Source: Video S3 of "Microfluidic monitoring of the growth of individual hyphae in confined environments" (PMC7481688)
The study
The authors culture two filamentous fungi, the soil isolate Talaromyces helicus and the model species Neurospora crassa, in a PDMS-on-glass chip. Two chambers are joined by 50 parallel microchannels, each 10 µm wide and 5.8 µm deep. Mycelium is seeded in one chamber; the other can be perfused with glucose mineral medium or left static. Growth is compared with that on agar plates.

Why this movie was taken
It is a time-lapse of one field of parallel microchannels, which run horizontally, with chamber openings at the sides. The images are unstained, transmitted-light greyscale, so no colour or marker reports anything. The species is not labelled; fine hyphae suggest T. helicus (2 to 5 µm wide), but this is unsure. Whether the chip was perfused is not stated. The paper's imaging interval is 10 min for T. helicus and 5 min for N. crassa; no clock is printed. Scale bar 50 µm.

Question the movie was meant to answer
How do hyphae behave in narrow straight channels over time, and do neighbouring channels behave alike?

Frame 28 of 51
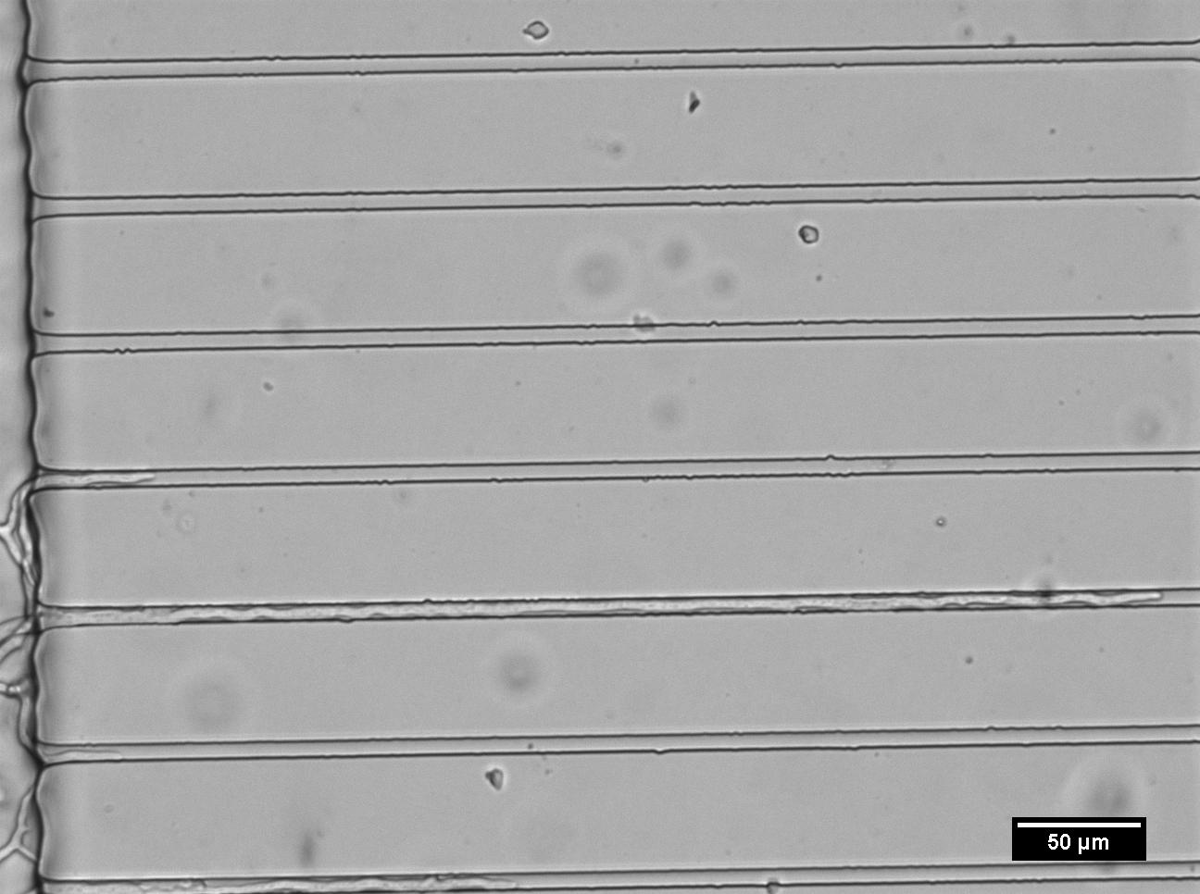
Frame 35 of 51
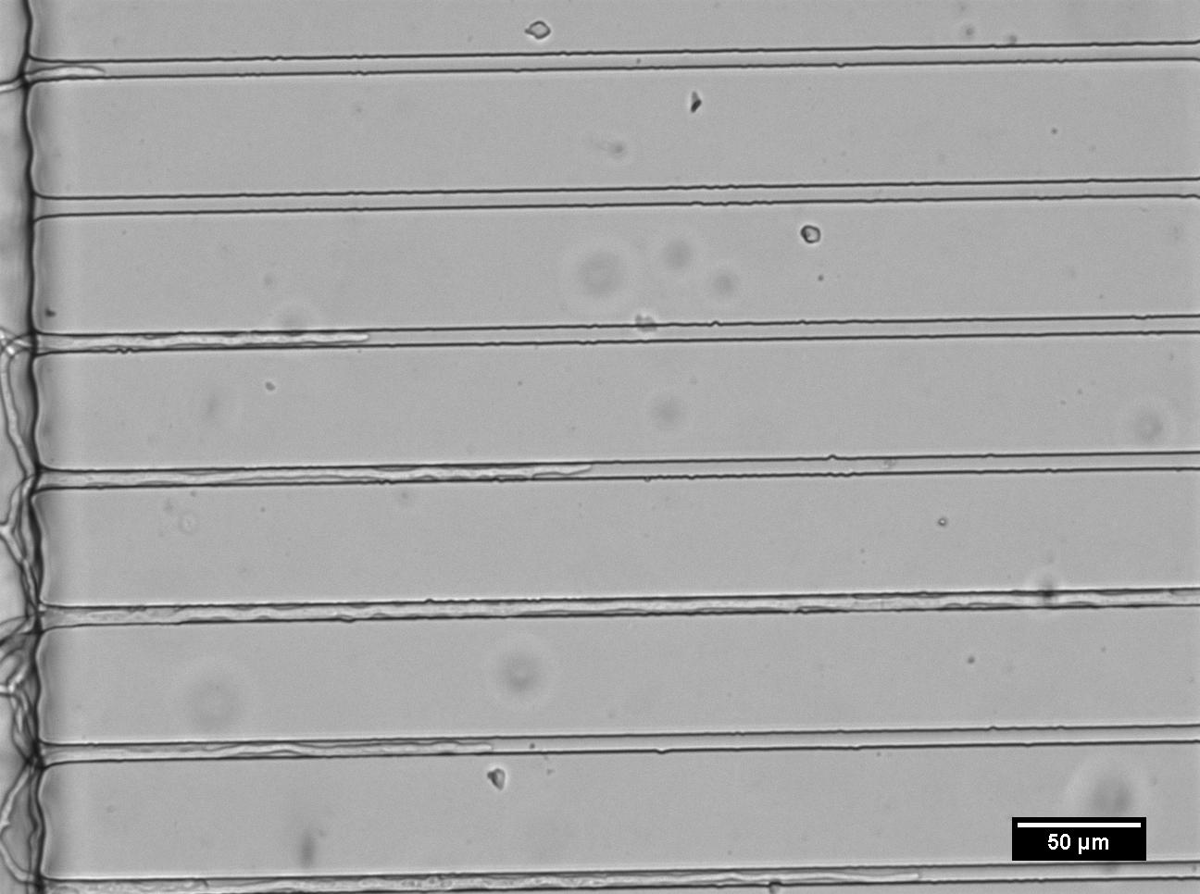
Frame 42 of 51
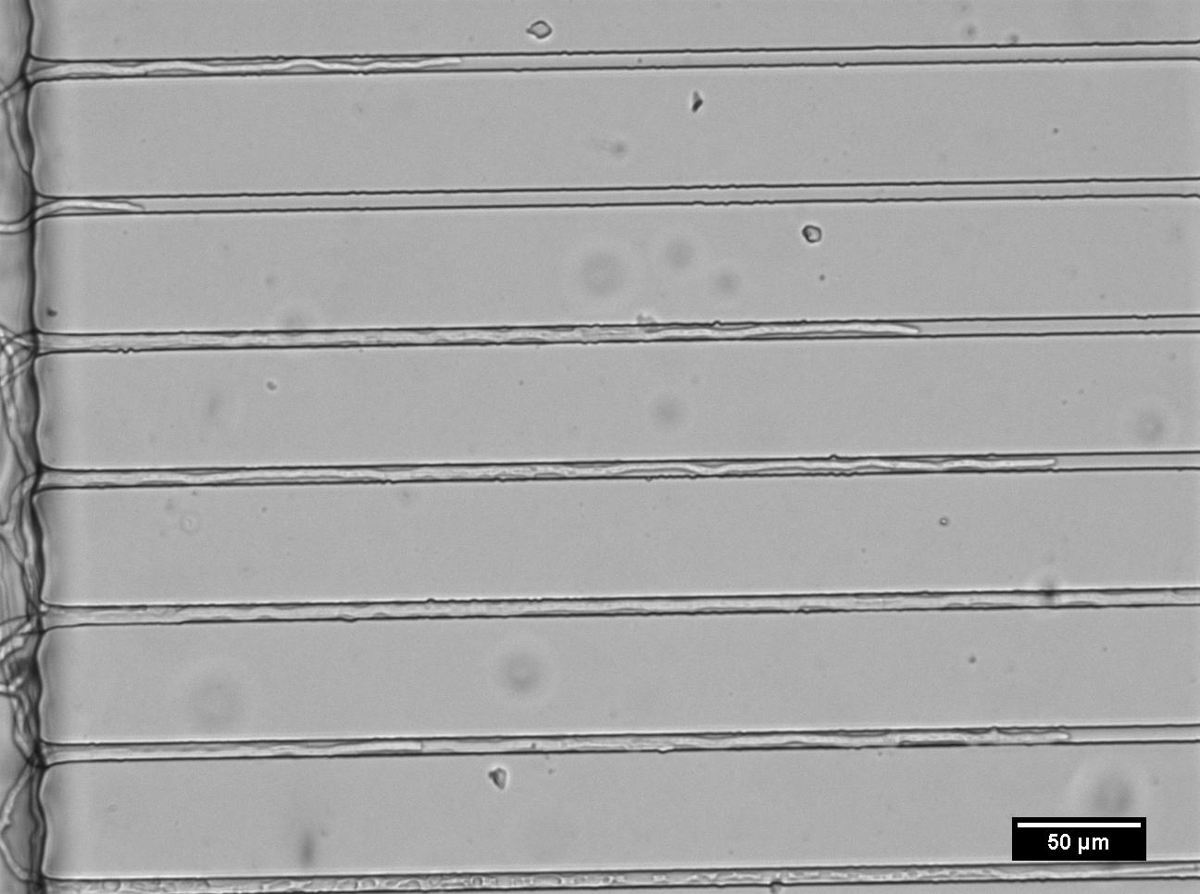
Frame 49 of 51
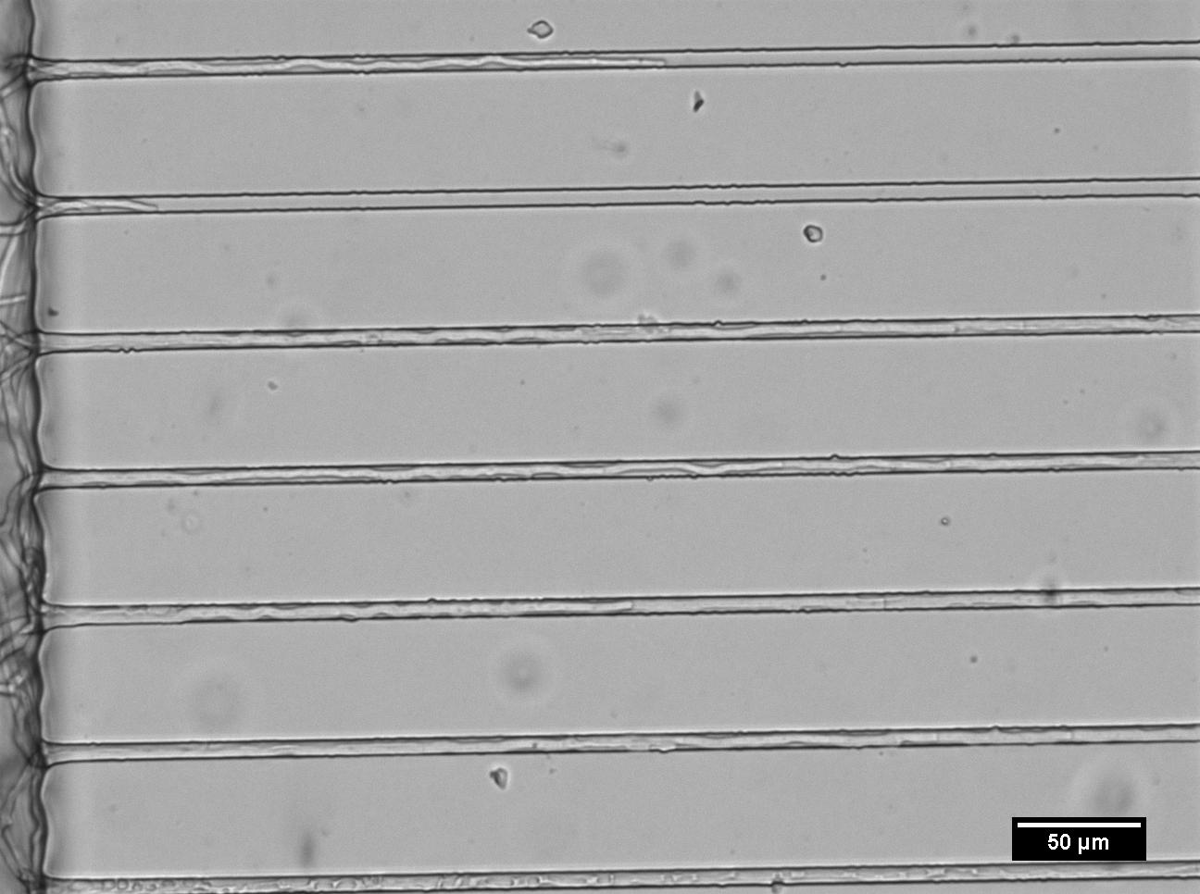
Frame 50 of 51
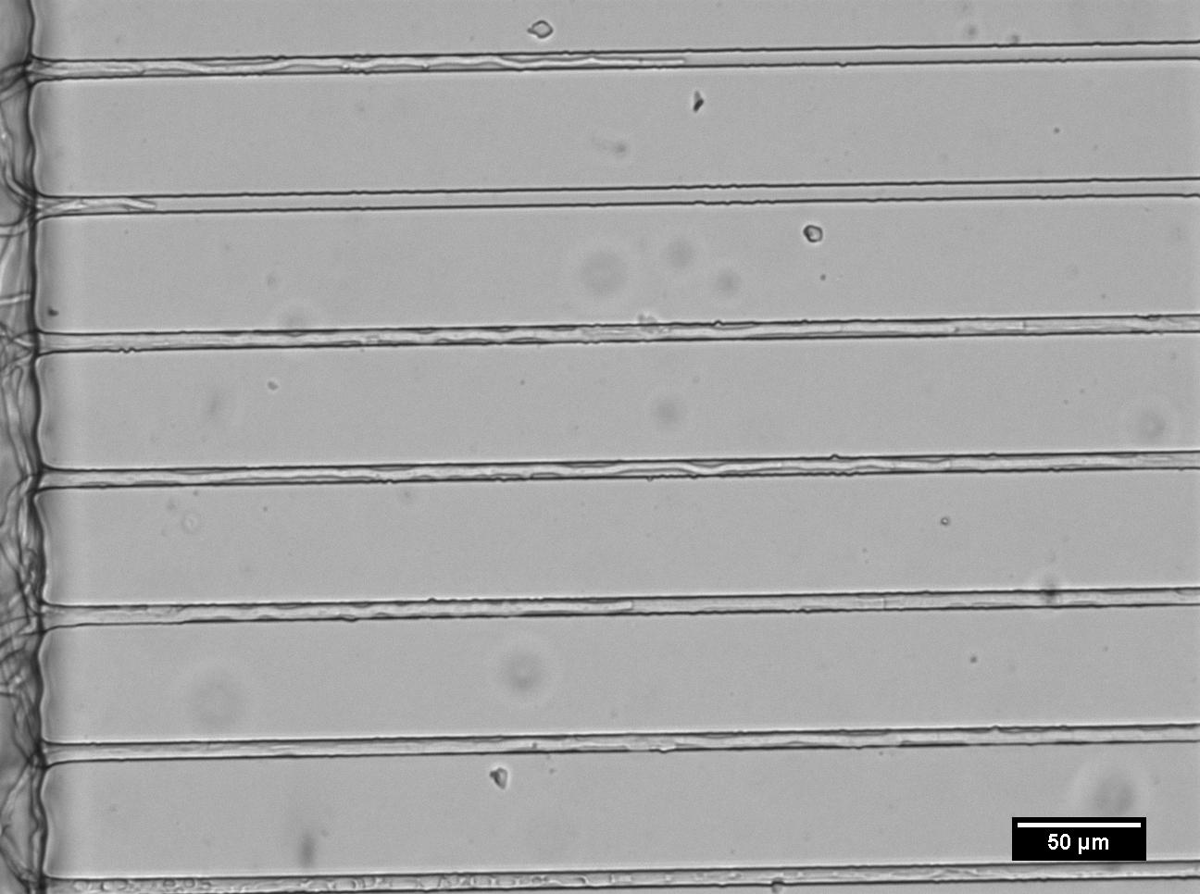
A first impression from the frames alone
Nearly one hypha per channel despite a crowd at the mouths. Seen: many tubes pile up along the chamber wall and pass occupied mouths, yet the first occupant stays the only clear hypha in six of the seven channels. Around frame 29 one tube passes the fourth channel's mouth, which already holds a hypha, and turns into the empty third. The exception is the channel whose first hypha was slowing: a second tube squeezes in at about frame 44, so the width does not strictly forbid two. Inference: the first hypha may partly plug the mouth, deplete nutrient inside, or cause avoidance of kin. Avoidance between neighbouring hyphae is known in young mycelia, but whether it acts here is a guess.

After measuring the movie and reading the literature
Second hyphae do enter occupied channels, but slowly
The movie seems to show one fungal thread per narrow channel, but a close look finds a clear second thread in three of seven channels and less certain signs in three more, which agrees with what the authors already wrote.

The test that would decide this finding, entry per tip encounter at empty versus occupied mouths, could not be run: the dark chamber wall and piled tubes hide the tips. What follows is a count of occupants, not of choices.

Hyphae leave a crowded chamber and enter narrow channels. The first reader saw one hypha per channel in six of seven and wondered about plugging, depletion or avoidance. The crowd is real. Around frame 29 one tube passes channel 4, which already holds a hypha, and turns into empty channel 3. A second tip enters channel 2 from frame 44, where the first had stopped.

The count does not hold. Plotting frame-to-frame change in the upper and lower lane of each channel, with close-ups, gives a clear second hypha in 3 of 7 channels: channel 6 at frame 29 beside a growing leader, channel 2, and channel 1 at frames 49-50. Channels 3, 5 and 7 are uncertain, since their extra tubes may be branches or were not trackable. Channel 4 shows none, and the tracker found nothing there.

Followers are easily missed. In the two channels tracked, 6 and 3, they move at 7.0 and 6.0 micrometres per frame against 29.1 and 30.8 for leaders. The source paper already says an occupant does not automatically prevent a second hypha, and that the second is slowed by 69% in Neurospora and 16% in Talaromyces. Leader speeds suggest Neurospora; that is inference.

Some results go against simple crowding. Two of the three clear entries, channels 1 and 2, came after the leader had slowed or stopped, and in Video S4 the obvious late front also follows a first hypha that was not advancing. Channel 4 stayed single for over 20 frames. Channel 6 shows that a slowing leader is not required, but a weak tendency is not excluded; late entries also coincide with a denser crowd.

Other movies differ. S2 has several fronts in 7 of 7 measured channels. S1 has trailing fronts, entrants and branches unseparated. S4, with thick tubes, has mostly single leading fronts. This fits tube thickness setting co-occupancy, but thickness was not measured across movies.

Avoidance rests on one tube passing one mouth, which wall-following explains. A study of confined fungi reports self-avoidance in other species but not prevalently in Neurospora; another describes several hyphae entering one channel. Best account: late, slow followers in a tight space, already in print; the cause of the slowing is untested.

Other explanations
(1) Avoidance by signalling, about 5%. For: one pass-by of occupied ch4 into empty ch3; negative autotropism is published for confined hyphae. Against: ch6 entered beside a growing leader; the study says N. crassa lacked prevalent self-avoidance; wall-following explains the pass-by.
(2) Partial plugging of the mouth as a main cause, about 10%. For: ch4, S4. Against: entry into ch1, ch2, ch6. It overlaps with crowding and is not separated from it here.
(3) Nutrient depletion inside, about 5%. For: the paper considers N. crassa nutrient-limited. Against: no direct evidence; leaders in ch3-ch6 kept moving across the field.
(4) Entry is favoured when the first hypha slows or stops, about 10%. For: ch1, ch2, and S4 channel 1. Against: ch6, where the leader moved x=106 to 194 px in the frame of second entry; ch3 and ch5 would also count against it if their second tubes are entrants. Late entries are confounded with growing crowding.
(5) Trailing fronts are branches. Possible in ch3, true in part in ch7; not in ch2 or ch6, where the second tip is seen at the mouth.

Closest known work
PMC7481688 (source, opened) is nearest: same device, states second entry and slowing. New here is only a per-channel count in one movie and a weak link of two of three clear entries to slowed leaders. PMC12109565 (passages opened): negative autotropism in confined Pycnoporus and Armillaria, not prevalent in N. crassa. PMC11684722 (passages opened): multiple hyphae enter the same channel and add packing; other species. PMC8163874 (passages opened): soil-chip foraging; nothing on exclusion in the passages found. PMC6613077 and PMC8092280: search listing only.

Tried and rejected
Whole-channel kymographs mixed the lanes, so lanes were separated. The automatic tracker failed in ch5 and ch1, with scores like those of negative channel 4; those speeds are not used. Counting tip encounters at mouths was not possible. Drift and splicing excluded. S4 kymographs are dominated by internal texture and a focus jump near f28, so hidden followers there are not excluded. I first dismissed the stalled-leader link outright; ch1 speeds and S4 channel 1 do not allow that, so it stands as an open rival.

